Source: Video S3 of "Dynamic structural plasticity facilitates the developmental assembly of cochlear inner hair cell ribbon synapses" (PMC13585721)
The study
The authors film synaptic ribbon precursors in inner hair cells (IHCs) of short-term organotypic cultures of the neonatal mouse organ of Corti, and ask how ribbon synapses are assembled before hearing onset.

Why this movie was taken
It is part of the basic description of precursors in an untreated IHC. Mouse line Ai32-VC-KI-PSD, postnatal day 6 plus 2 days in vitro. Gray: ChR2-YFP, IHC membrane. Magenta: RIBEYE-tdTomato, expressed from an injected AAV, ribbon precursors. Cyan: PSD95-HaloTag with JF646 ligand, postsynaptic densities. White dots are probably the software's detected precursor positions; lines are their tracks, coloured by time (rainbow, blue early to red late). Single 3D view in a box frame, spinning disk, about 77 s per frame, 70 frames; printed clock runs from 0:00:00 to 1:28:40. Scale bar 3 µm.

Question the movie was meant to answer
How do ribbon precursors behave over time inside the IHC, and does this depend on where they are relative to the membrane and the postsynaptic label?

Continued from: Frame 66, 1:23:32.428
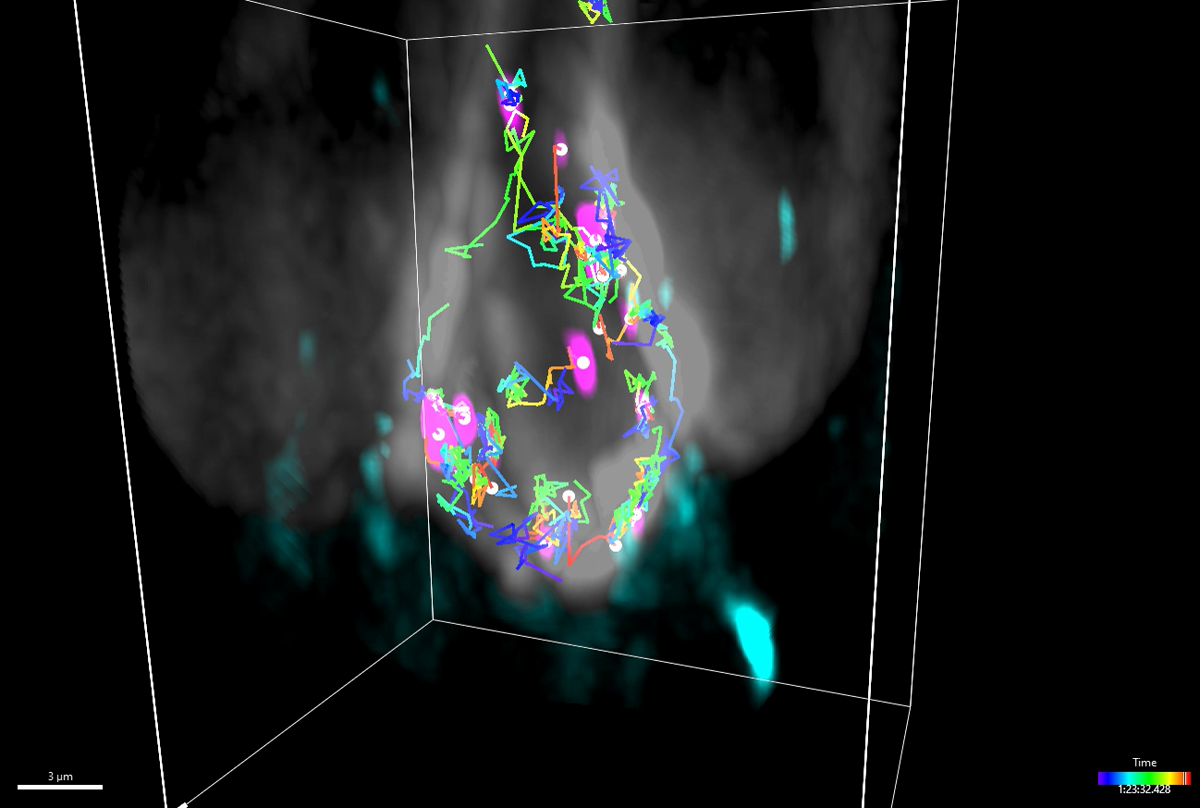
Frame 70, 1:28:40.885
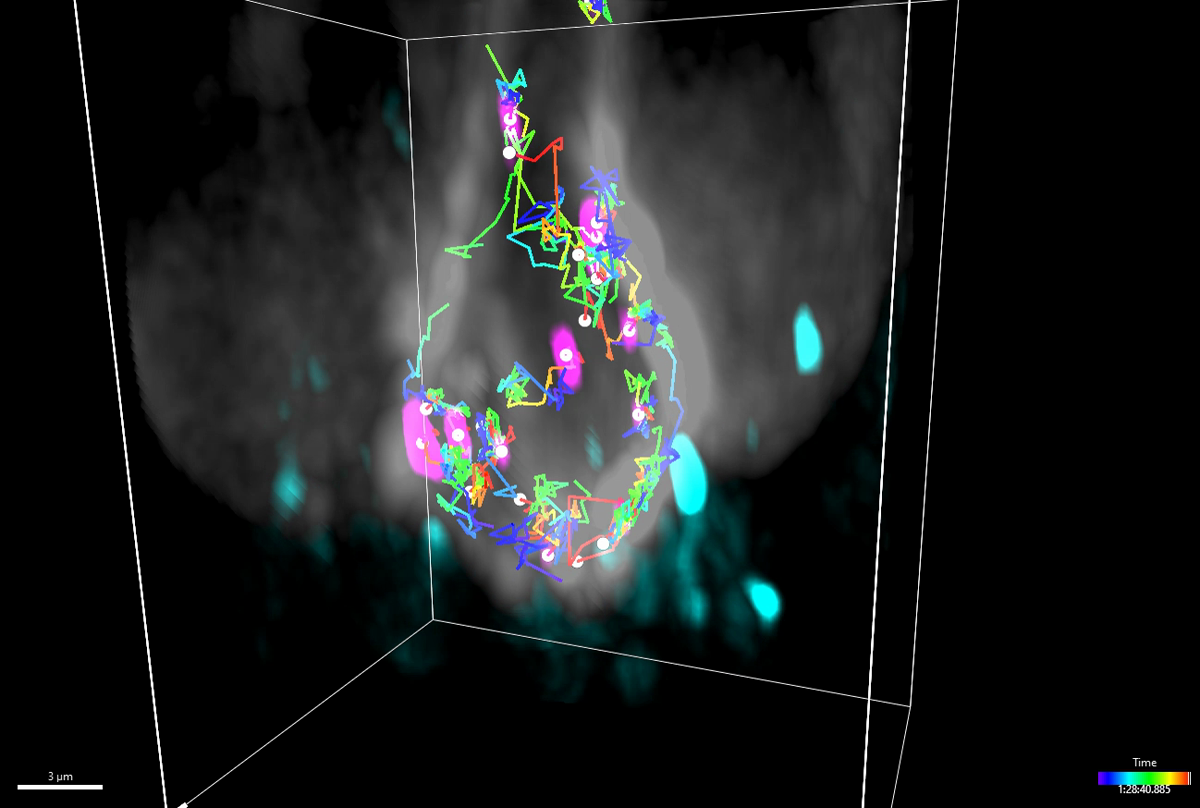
The precursors end the recording still pausing, running and regrouping, with no contact having become a convincing fusion. On the basal flank, a gap again opens between the large precursor and its neighbour, widest at 1:26:06 with centres about 1.7 µm apart, before they draw closer. Repeated parting supports reversible tethering or overlap.

The small precursor that had run apically pauses until 1:26:06, then moves about 1.9 µm sideways across the cell in two steps, ending just below the uppermost RIBEYE body without showing merging. Microtubules in these cells are thought to run mainly apicobasally (PMC11042220), so this sideways move fits motor transport along them less well than the earlier run; free movement is possible. A faint tracked position crosses the base to the flank in one interval; later, tracked positions there shift poleward.

No bright PSD95 lies close to the dim membrane precursor now: the nearest large patch is about 2.7 µm away, across the wall, at 1:26:06, and about 5 µm away, farther basally, from 1:27:23. The precursor moves only about 0.4 µm, so its retention does not follow PSD95, and no nearby RIBEYE visibly gathers at the basal patch.

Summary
Inner hair cells build ribbons from many RIBEYE precursors. In other work, these travel partly on microtubules, frequently fuse and divide (PMC11042220), and become anchored at active zones by bassoon (PMC12799213). In this cell, precursors were in several places from 0:00, both in the interior and beside the membrane. They alternated between pauses and runs of 1–3 µm, often within one 77-s interval, and frequently reversed. The mid-cell precursor jumped between 20:33 and 21:50, and a small upper one ran almost 3 µm by 1:22:15. Motors could have driven such runs, but microtubules were unlabelled, and in inner hair cells precursors off microtubules moved faster on average than those on them (PMC11042220).

Precursors met repeatedly, and the contacts reversed or stayed unresolved. The converging pair touched at 33:24, parted by 34:42 and met again by 48:50. The flank pair touched by 53:58, kept a waist between its two lobes, and was separated by a gap by 1:17:07. No convincing fusion occurred. A dim precursor reached the membrane by about 2.5 min and stayed close to it thereafter, while PSD95 beside it came and went.

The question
Partly. The movie clearly shows pauses, runs, reversals and reversible contacts (33:24–34:42, 48:50–1:04:15, 53:58–1:17:07). Dependence on location is less clear. Some membrane-near precursors were retained: the dim one ended about 0.7 µm from its 29:33 position. Others left the wall (33:24) or moved along it (8 min), and interior precursors also paused for long periods, so the membrane favours retention at most. A role for PSD95 is not shown. The dim precursor stayed when the nearest bright PSD95 was over 3 µm away (2.5–10 min) and when PSD95 faded or shifted (1:19:41–1:28:40). Basal-flank RIBEYE was also retained, but there dimmer PSD95 persisted and the rendered version (Video S2) keeps postsynaptic surfaces through most of the recording, so a postsynaptic contribution cannot be excluded. One projected view hides depth, and some tracks follow barely visible RIBEYE. Distances and speeds measured in 3D across several cells are needed.

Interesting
1. Precursors can touch for about 22 min and separate again (53:58–1:17:07). Fusion may need a step after contact, such as scaffold rearrangement. Earlier work likewise left open whether apparent fusions are mixing or transient tethering (PMC11042220). I am fairly sure of the separation but less sure of true contact, because of depth overlap. Two differently labelled RIBEYE pools imaged at higher axial resolution would reveal mixing or exchange.

2. The dim membrane precursor stayed local while PSD95 changed beside it. A presynaptic tether such as bassoon may hold it. I am fairly sure of the retention, not of its cause. Imaging labelled bassoon, then comparing bassoon-deficient cells, would test this. PSD95 patches often changed within one interval, so a bouton-membrane label should check whether boutons or focus moved.

3. By 1:28:40, many basal tracks follow the cell's periphery around a sparsely visited centre. The nucleus may exclude precursors, or transport may be mainly cortical. Confidence is low, since the mid-cell precursor overlies this region. A nuclear dye and a live microtubule label, analysed in 3D, would distinguish these.

